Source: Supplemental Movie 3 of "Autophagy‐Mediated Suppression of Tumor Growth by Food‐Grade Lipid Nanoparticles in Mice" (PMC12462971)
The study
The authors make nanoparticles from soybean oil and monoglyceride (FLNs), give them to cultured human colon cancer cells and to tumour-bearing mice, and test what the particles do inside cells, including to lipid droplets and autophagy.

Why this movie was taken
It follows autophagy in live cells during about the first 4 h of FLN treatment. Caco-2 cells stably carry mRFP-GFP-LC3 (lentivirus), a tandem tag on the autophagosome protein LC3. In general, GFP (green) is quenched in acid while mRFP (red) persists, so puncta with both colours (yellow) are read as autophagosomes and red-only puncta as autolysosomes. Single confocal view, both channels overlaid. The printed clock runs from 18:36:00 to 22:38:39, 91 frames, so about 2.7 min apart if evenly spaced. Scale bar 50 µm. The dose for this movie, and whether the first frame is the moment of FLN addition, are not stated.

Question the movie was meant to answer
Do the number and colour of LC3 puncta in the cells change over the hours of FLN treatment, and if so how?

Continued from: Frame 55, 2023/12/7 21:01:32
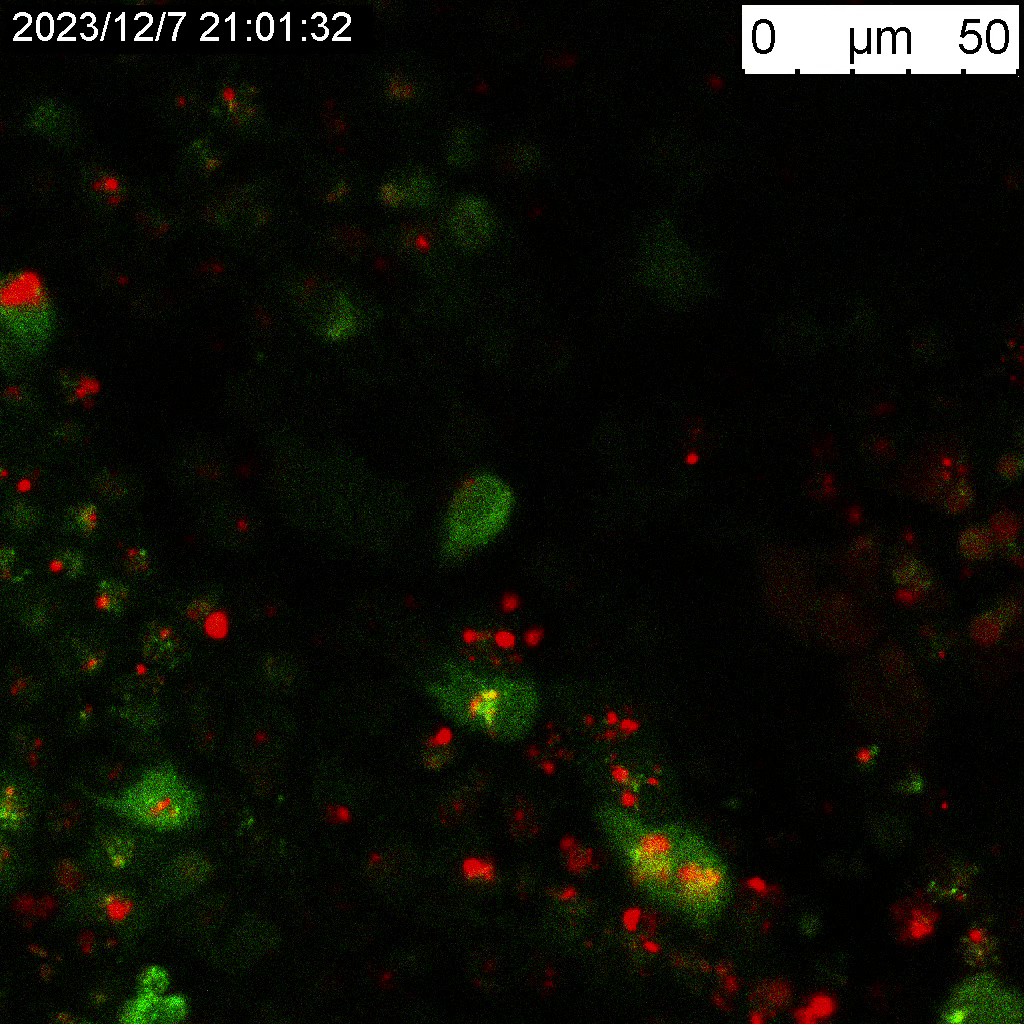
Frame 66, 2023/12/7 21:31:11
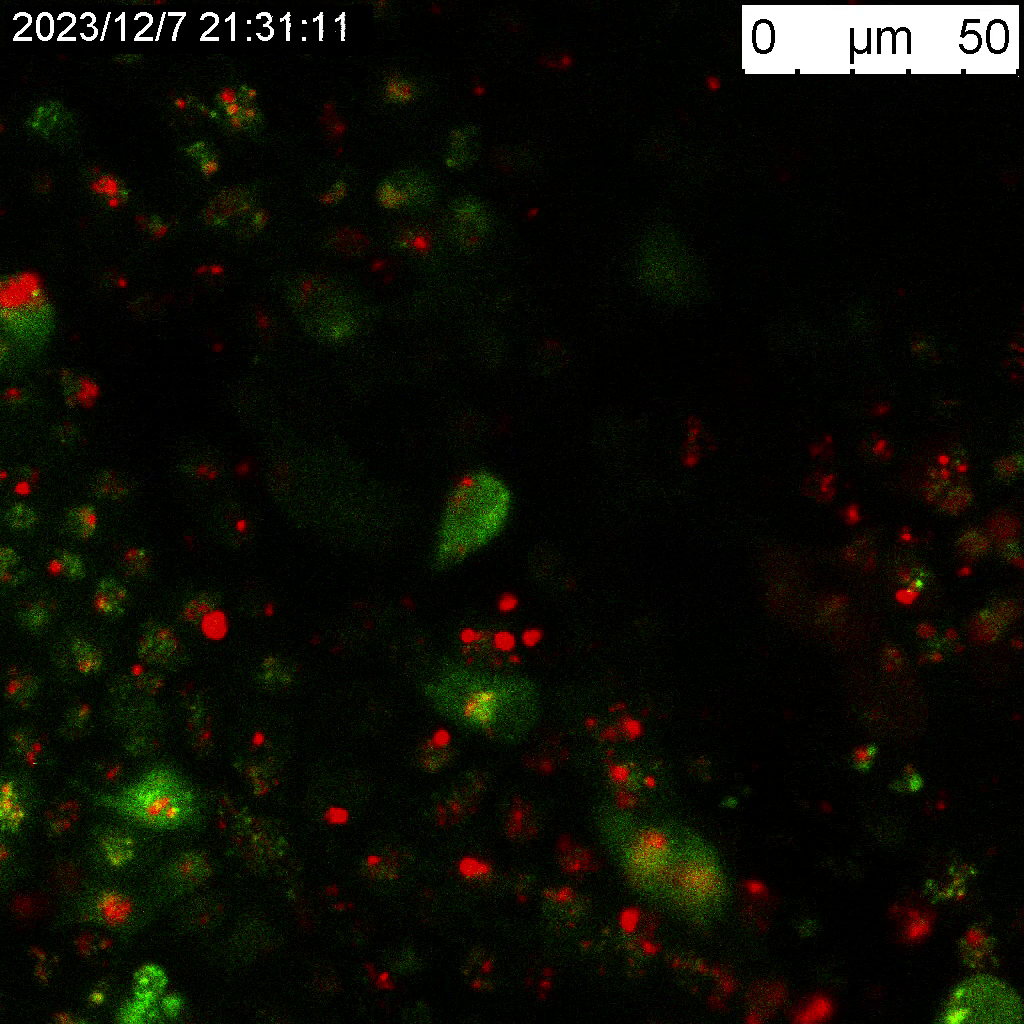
More of the Caco-2 cells now show LC3 compartments, including ones that had barely recruited it. A smooth, GFP-dim cell at the far corner of the upper colony is the clearest case: within a nearly constant outline it gathers its LC3 into several GFP-bright puncta with little mRFP, as expected for new, unacidified autophagosomes. The tailed diffuse cell expands its short streak into a cluster of mRFP-rich and mixed puncta, probably as autophagosomes form and some acidify. Even the oval cell, its lower end now more pointed, shows small mRFP spots along its upper edge, though its LC3 stays mostly diffuse. These spots carry little GFP from when they are first seen, and the cell's profile is still widening, so they may be existing autolysosomes entering the section. In dim cells of the colony, mixed speckles become clearer, and GFP-bright spots appear beside mRFP bodies on the far side. Formation therefore probably continues, although a changing section adds to the count.

The elongated cell's compact lumps fade into a broad mRFP–GFP haze, the far one first. Its outline softens too, and the mRFP body nearest its narrow tip blurs over the same minutes, while bodies beside and below it stay sharp. This cell is probably leaving the section rather than dispersing its vesicles, and the loss says nothing about quenching. The smaller cell draws its GFP-bright arms into a tighter patch, still mixed, so its unacidified LC3 has not cleared.

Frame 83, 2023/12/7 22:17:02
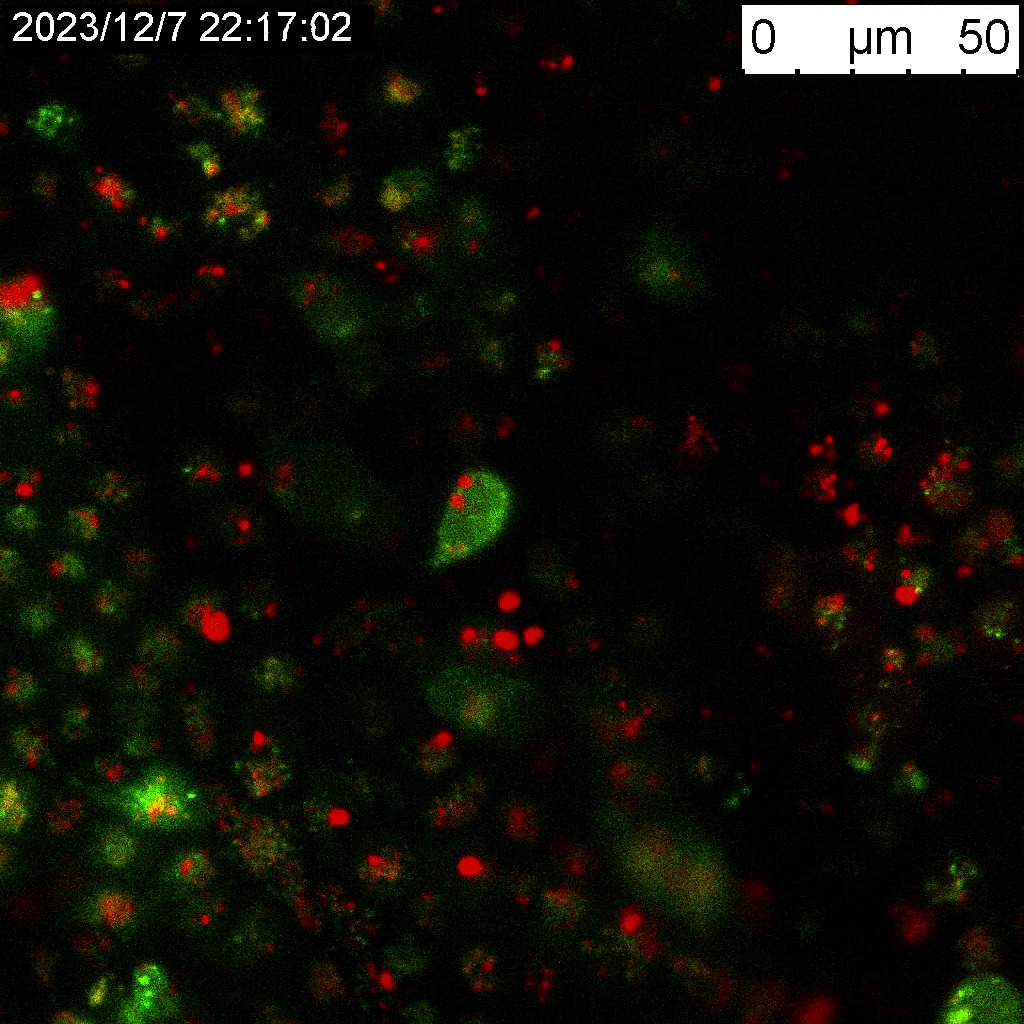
More of the Caco-2 cells come to show mixed pools of LC3 compartments, and the oval cell that long resisted recruitment now has distinct ones. By about 21:50 its faint spots have become two round, mRFP-only bodies 2–3 µm across, with smaller mixed spots near its pointed end, and they persist to 22:17. Their size suggests autolysosomes that have fused or tightly clustered. No GFP-positive stage precedes them at those places and the cell's profile keeps widening, so existing acidic bodies coming into the section are as likely as new ones maturing. The tailed cell keeps its mixed cluster and gains a lasting GFP-only spot at its edge, probably an unacidified autophagosome. The smooth corner cell keeps adding GFP-bright puncta around a dark centre, still with little mRFP, so recruitment there is running ahead of acidification.

Dim cells in the upper colony and beside the tailed cell show denser mixed speckles. mRFP puncta outside the two early cells climb from about 330 to 480 by 22:06 and then level off, and nearly half now carry GFP. An mRFP-rich body in a dim cell next to the tailed cell also swells and gains GFP, so fresh LC3 may be joining older autolysosomes, as expected if formation outpaces quenching. A changing section surely adds to the count. The elongated cell and its smaller neighbour fade to haze along with the mRFP bodies around them, so neither can be read as clearing its LC3.

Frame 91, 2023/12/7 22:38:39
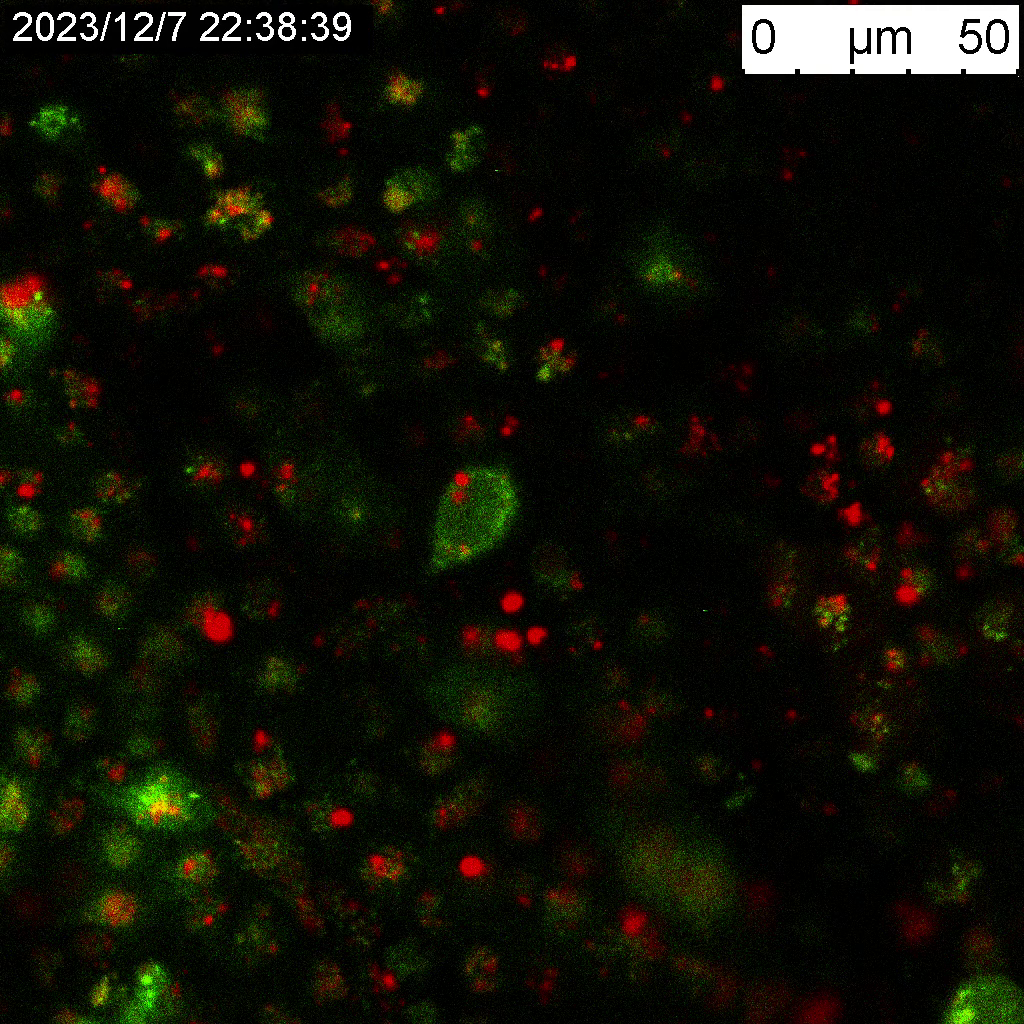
The Caco-2 cells hold their mixed LC3 pools nearly steady, with about the same number of puncta and the same mixed share as 20 min earlier, so formation and clearance may now be close to balance. The oval cell keeps its two mRFP-only bodies and a few mixed spots at the pointed end. Lasting this long without regaining GFP, those bodies are probably stable autolysosomes whose mRFP outlives degradation. The tailed cell likewise keeps its mixed cluster and GFP-only edge spot, which may be an autophagosome slow to mature or a reporter aggregate.

The oval cell's diffuse GFP dims steadily from about 22:25, leaving a clearer rim while its profile widens by a quarter, and some upper-colony clusters blur while others sharpen. A section moving through the cells explains this better than LC3 loss, and also limits the reading of GFP-bright spots emerging in a hazy upper cell.

Over four hours, more cells show puncta, and mixed ones make up a growing share although mRFP-only compartments persist throughout. That suggests continued formation with at least partial acidification, not uniform block or clearance; attributing it to FLNs needs an untreated control.

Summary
LC3 marks autophagosomes. The tandem tag then reports their fate, because GFP is quenched after fusion with an acidic lysosome while mRFP lasts longer. At 18:36 the Caco-2 cells differed widely: a few held bright diffuse LC3, one elongated cell and its smaller neighbour already had puncta, and most were dim. Between 18:41 and 20:15 those two cells clustered, loosened and regrouped mixed vesicles, much of it reversibly and without a change in GFP-to-mRFP balance. GFP and mRFP puncta appeared in dim cells by 19:35, in no fixed order. From about 20:15 to 22:06, mRFP-only and especially mixed puncta became visible across much more of the colony, then levelled off. The tailed cell built a mixed cluster, a smooth corner cell gathered its LC3 into GFP-bright puncta, and the oval cell came to show two mRFP-only bodies by 21:50. Probably autophagosomes kept forming while at least some acidified. The two early cells blurred late, so their fate is unreadable. A slowly changing section inflates the apparent rise by an unknown amount.

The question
Partly. Visible puncta increase: mRFP puncta outside the two early cells go from about 120 at 20:15 to about 480 by 22:06 (compare 20:15 with 22:17; 18:36 is a poor baseline, because the left-colony sphere is still blurred then and sharp by 19:00). The corner cell is the best evidence for new compartments, since its outline hardly changes while puncta form, between 21:01 and 21:55; the tailed and oval cells gain puncta too, but their profiles widen. Colour shifts moderately toward mixed: about a quarter of mRFP puncta also carry GFP at 20:15 and nearly half by 22:06, only partly through crowding. mRFP-only puncta also rise in number, so neither a complete acidification block nor wholesale conversion to autolysosomes is seen. Slower quenching, faster formation, or a section reaching cells with mixed puncta could each cause the shift. The kymograph's gaps are not biology or focus: the field shifts sideways by up to about 5 µm, and once followed, the sphere is steady from about 19:00 and the late mixed patch builds up gradually. The size of the increase stays uncertain because one set of cells blurs as others sharpen. Without an untreated control or known addition time, FLNs cannot be named as the cause.

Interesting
1. Large mRFP-only spheres persist for hours: one beside the left colony, about 4.5 µm across at 19:30 and 5.6 µm at the end, and four of roughly 2–4 µm above the smaller active cell at 21:31. They could be swollen autolysosomes, or autofluorescent or lipid-rich bodies. Persistence is fairly sure; growth is less so because the signal saturates, and identity is not known. Test with LAMP1, a lipid dye and reporter-free cells.

2. By 21:31 the left colony shows discrete mixed patches spaced roughly 10 µm apart, perhaps one per cell. This may be pericentrosomal or apical clustering, newly formed or newly in the section. The spacing is moderately sure, its cause unsure. Test with z-stacks, membrane and centrosome markers, and nocodazole.

3. A GFP-bright cell at the lower edge of the field, smooth at 18:36, carries rounded lobes by 18:55 that enlarge and remain at 22:38, with GFP-bright spots inside them by 21:31. It may be blebbing from stress or early death, or simply protruding. The lobes are fairly sure; whether they formed or came into the section, and what they mean, is not. Test with z-stacks, annexin V, a caspase reporter and vehicle-treated cells.

